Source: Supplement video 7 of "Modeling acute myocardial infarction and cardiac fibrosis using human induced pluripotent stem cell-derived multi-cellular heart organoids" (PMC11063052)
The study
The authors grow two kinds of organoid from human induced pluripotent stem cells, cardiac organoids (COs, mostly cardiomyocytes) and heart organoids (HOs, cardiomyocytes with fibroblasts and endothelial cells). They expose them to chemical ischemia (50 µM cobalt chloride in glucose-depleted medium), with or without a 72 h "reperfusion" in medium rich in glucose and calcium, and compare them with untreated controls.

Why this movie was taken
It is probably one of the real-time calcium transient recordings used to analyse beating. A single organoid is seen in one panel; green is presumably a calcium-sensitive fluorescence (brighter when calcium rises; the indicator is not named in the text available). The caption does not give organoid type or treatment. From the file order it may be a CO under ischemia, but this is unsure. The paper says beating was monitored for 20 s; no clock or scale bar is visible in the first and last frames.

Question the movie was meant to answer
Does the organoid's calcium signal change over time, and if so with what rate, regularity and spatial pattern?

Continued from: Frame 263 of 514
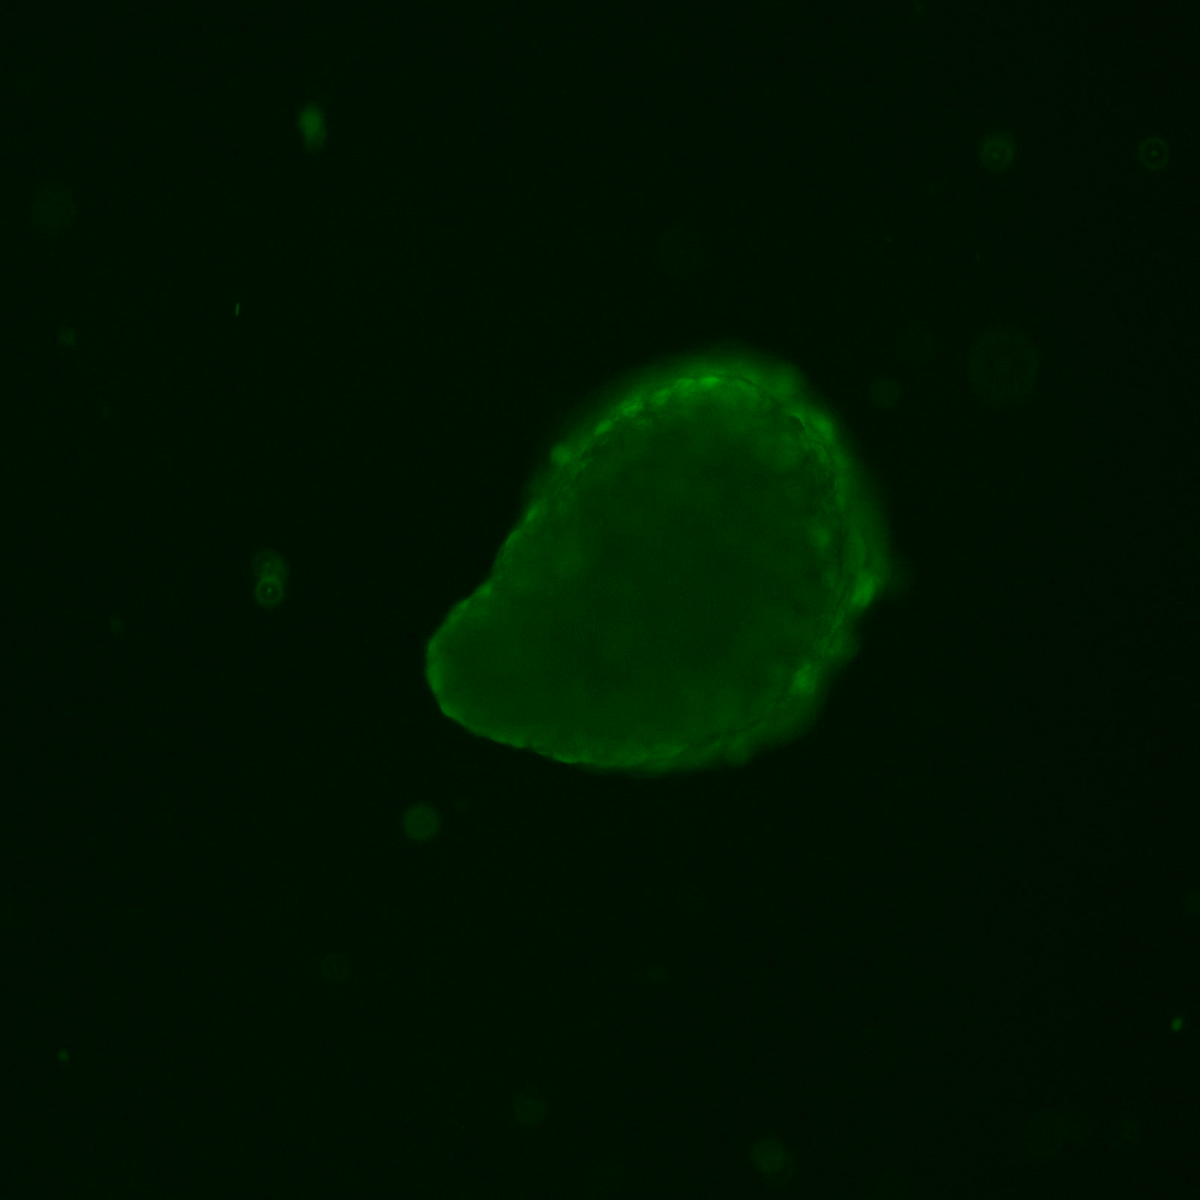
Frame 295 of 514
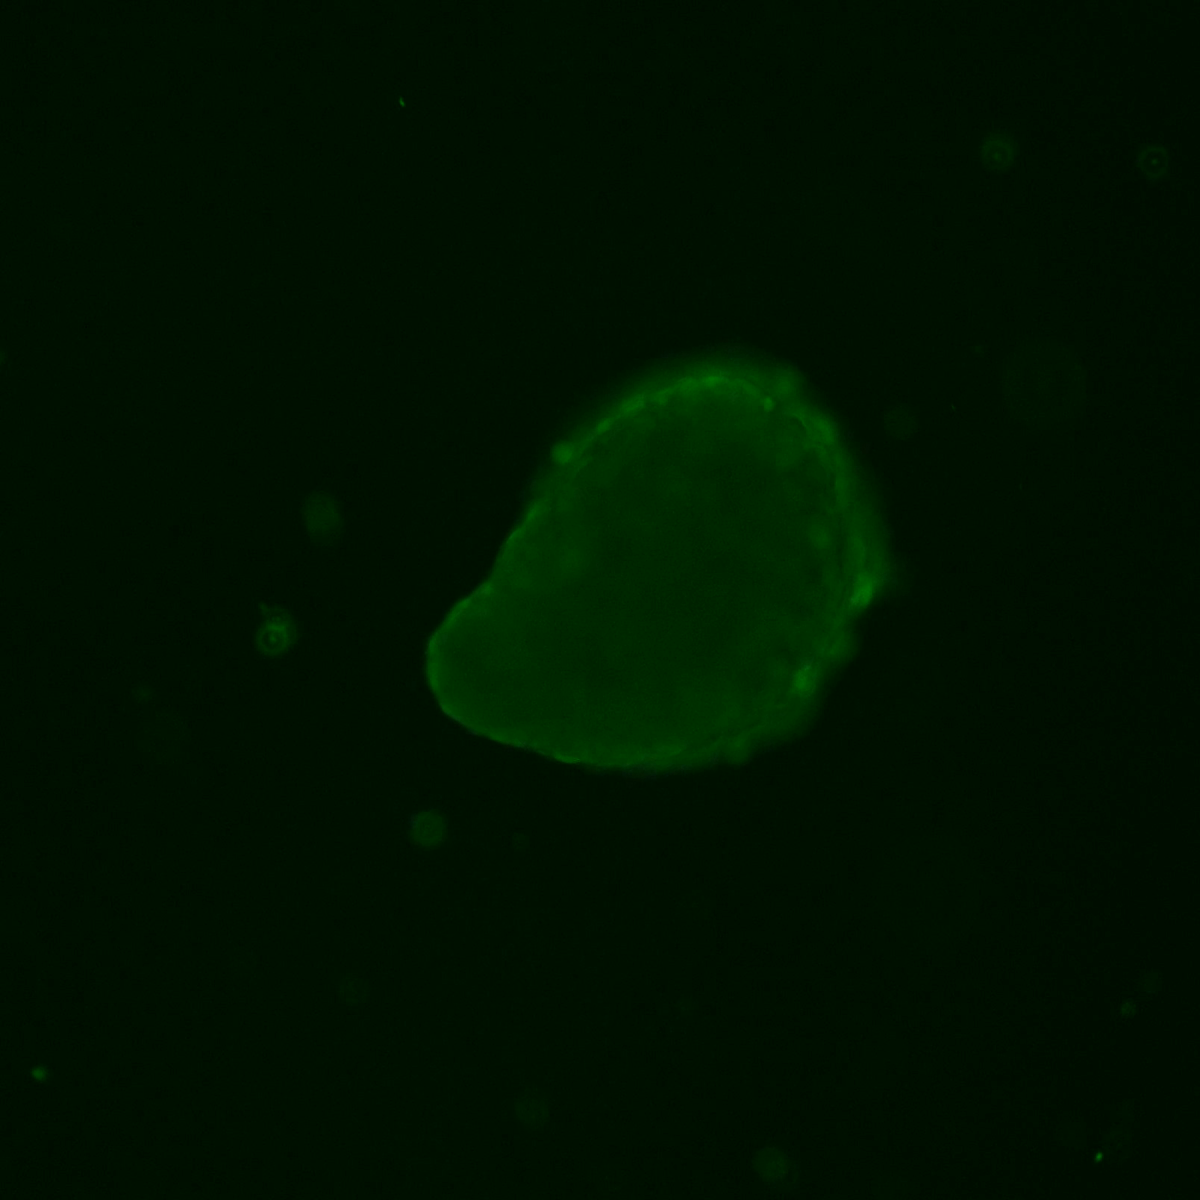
The cardiomyocytes return to diastole and stay there past the point where the steady rhythm called for the eighth beat. Most of the excess calcium left at frame 263 is gone by frame 268, and by about frame 274 body, rim and lobe are at rest, where they remain through frame 295. SERCA and the exchanger therefore still restore baseline despite the seventh beat's apparent plateau.

The seventh onset (frames 247–250) predicted the next at about frames 284–289, so the pacing cells appear slightly late. This could be ordinary beat-to-beat variation or slower drift to threshold, but the bodies outside slow before frame 284, jump by 290 and slow again, so uneven playback may explain part of the delay. A full beat hidden in that jump is unlikely, because none of the usual decay shows along the upper rim at frame 290. With no rise in resting calcium, the delay does not suggest calcium overload. The next onset will show whether the rhythm has changed.

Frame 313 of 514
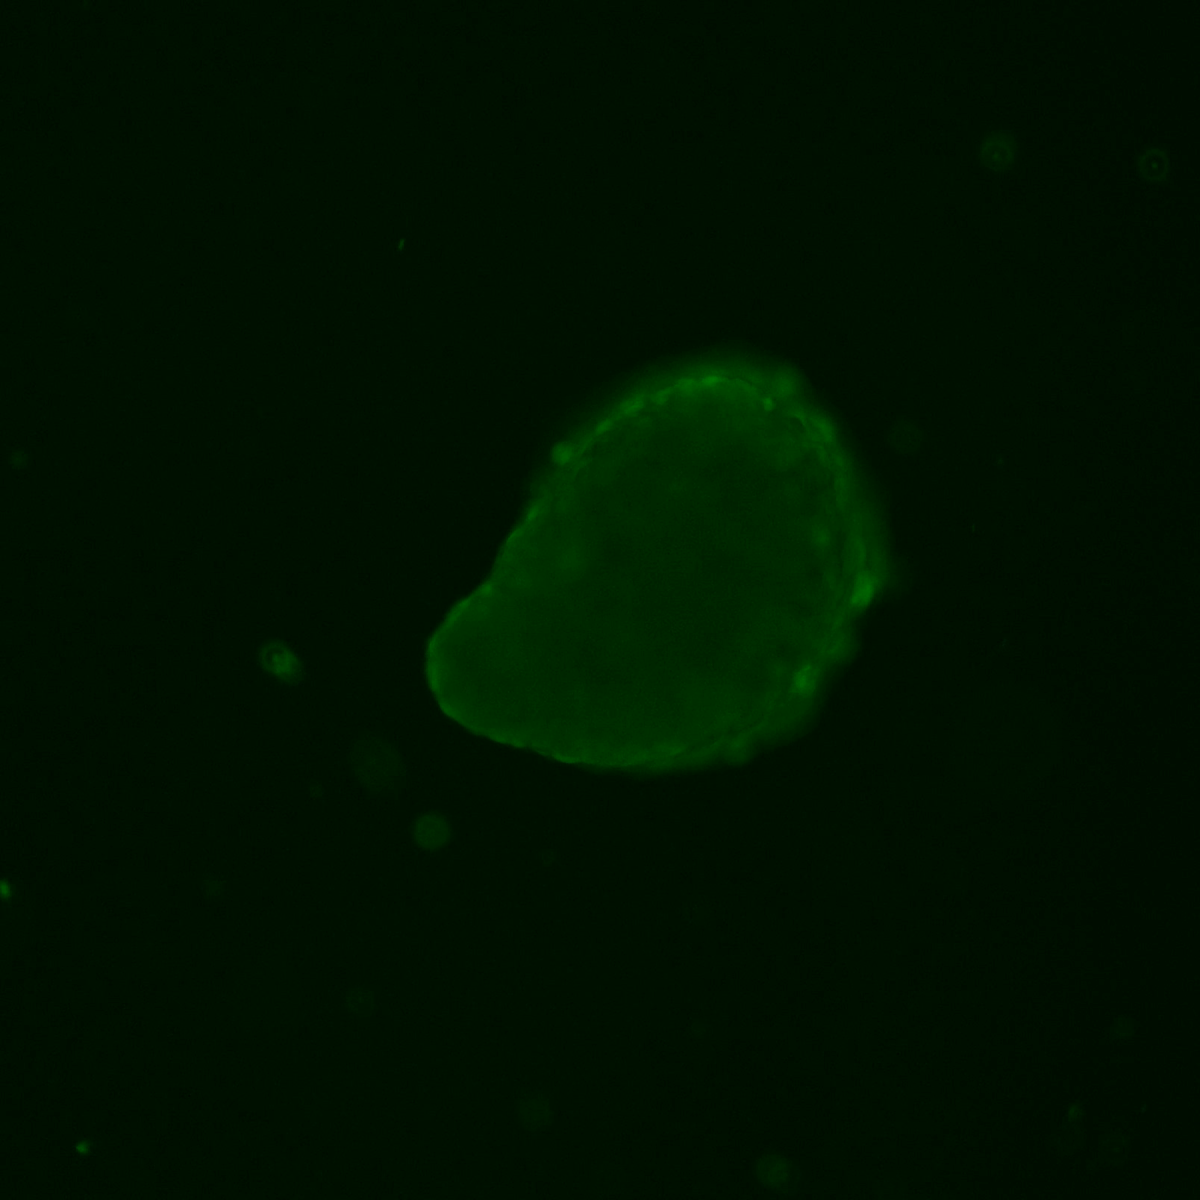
The cardiomyocytes fire the delayed eighth beat, so the pacemaker was late rather than failing. Body, lobe and rim go from rest at frame 295 to high calcium together at frames 296–298 and reach their peak at 299–300, which suggests the wave still spreads through the gap-junction network without a blocked region. This interval is 46 frames, against the usual 37–40. Slower drift to threshold in the pacing cells could explain it, but the uneven playback noted earlier may account for some of it, so I would not call this arrhythmia.

Calcium is down to half its rise by frame 301, leaves a modest excess by frame 304 and is near rest by frames 307–310. The signal drops by more than half with each new image, as in the earlier beats, so SERCA and the exchanger probably clear calcium as fast as before. The upper rim again peaks highest, and it is most displaced at frame 301, after the calcium peak, so the late beat also contracts the tissue.

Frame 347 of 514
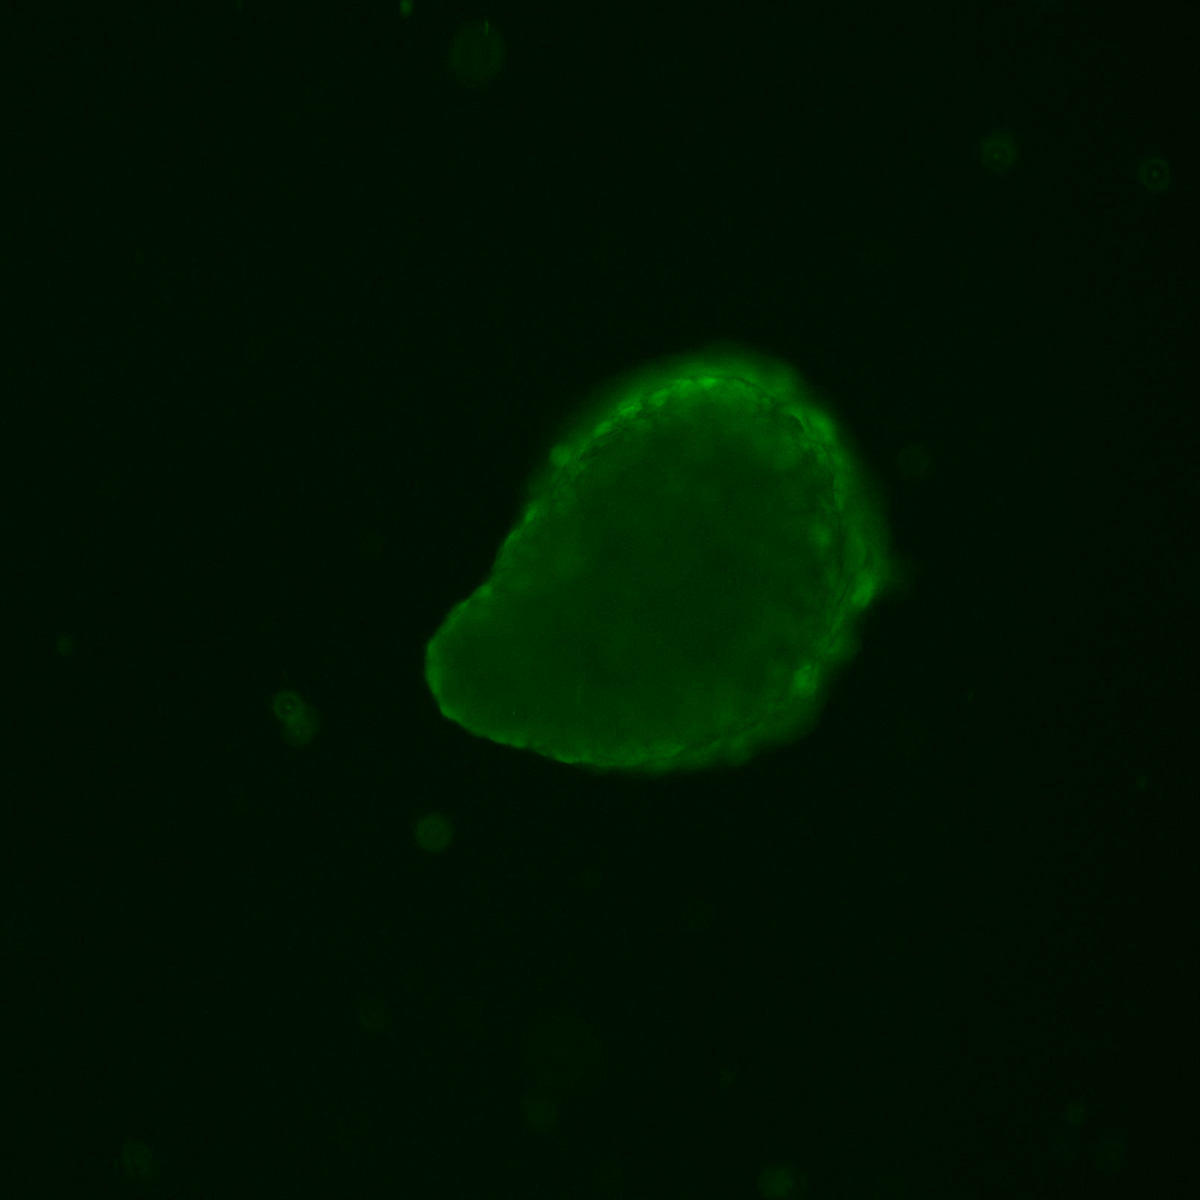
The cardiomyocytes fire a ninth tissue-wide calcium transient, so the late eighth beat did not begin a failure. Body, lobe and rim stay at rest through frame 337, begin to rise faintly and together at 338–340, are all bright by frame 341, and keep only a modest excess, mainly along the upper rim, by frame 347. This interval is about 42 frames, shorter than the last one of 46 but still longer than the early 37–40, so the pacing cells have only partly returned to their earlier rhythm. The eight intervals now average about 40 frames, near 39 beats per minute if the movie spans 20 s. One image is held for eight frames at 317–324 while the bodies outside advance by only about one step afterwards, so uneven playback still limits judgement of small rhythm changes.

The flat diastole and quick fall suggest that SERCA and the exchanger still keep pace. The lobe again responds more weakly than the rim, and both shift slightly after the calcium rise, so contraction continues.

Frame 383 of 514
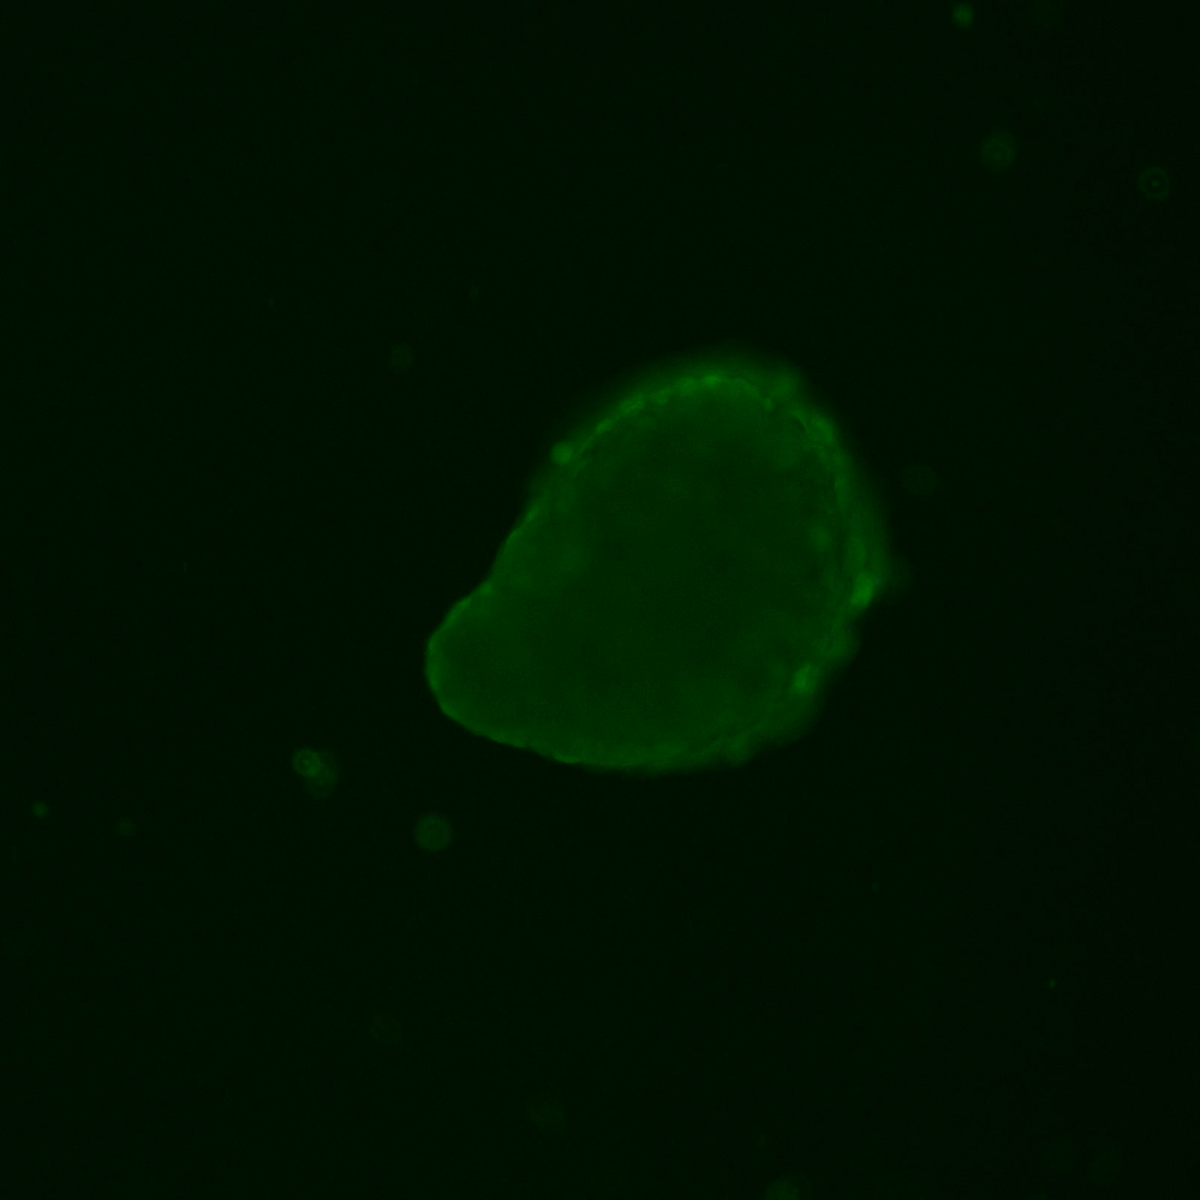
The cardiomyocytes clear the calcium left from the ninth beat and return to diastole, with no tenth beat by frame 383. Most of the excess is gone by frame 353. From frame 359 on, body, rim and lobe sit about as low as in earlier pauses, so SERCA and the exchanger still restore baseline without an upward creep in resting calcium.

By frame count the next beat is slightly overdue: the ninth onset (frame 338) predicted it at about frames 375–380. However, one image is held from frame 356 to 366, and the drifting bodies then advance by only about one step. If the fluid drifts steadily, some of these frames add no real time and the pause is a little shorter than it looks, so the delay of the pacing cells may be small. It also makes a hidden beat unlikely, as too little time passed for a full rise and recovery. The few bright cells on the broad side stay unchanged and excite no neighbours.

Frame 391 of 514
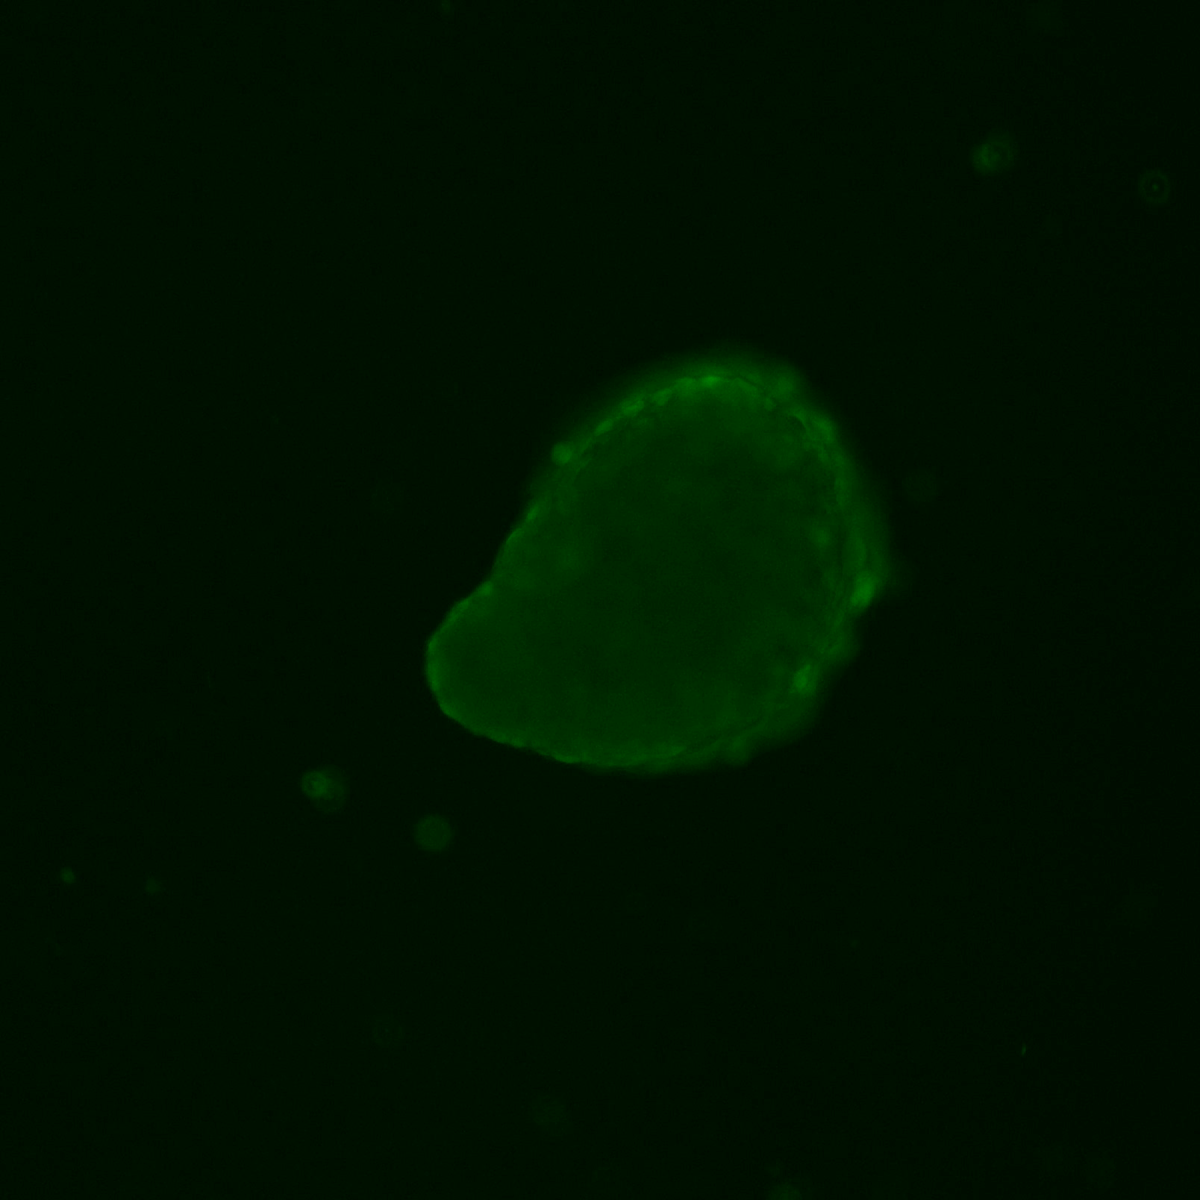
The cardiomyocytes fire the tenth tissue-wide calcium transient, so the overdue pause was a late beat and not a pacemaker failure. Body, lobe and rim are at rest at frame 384 and all bright by frame 385, with the upper rim again highest and the lobe weaker, so coupling still seems to carry each beat through the whole tissue. Counted in frames, the interval is about 47, against the early 37–40. The pacing cells may be reaching threshold more slowly, but the repeated image in this pause could account for part of the delay.

Only one bright image was recorded and is held through frame 390, so this beat's lower maximum probably means its peak was missed. By frame 391 less than a tenth of the rise remains; the bodies outside jump by about three ordinary steps at that point, so calcium had time to clear at its usual pace and the sudden drop is not faster pumping. The rim and lobe are shifted while calcium is high, so this beat also contracts the tissue.

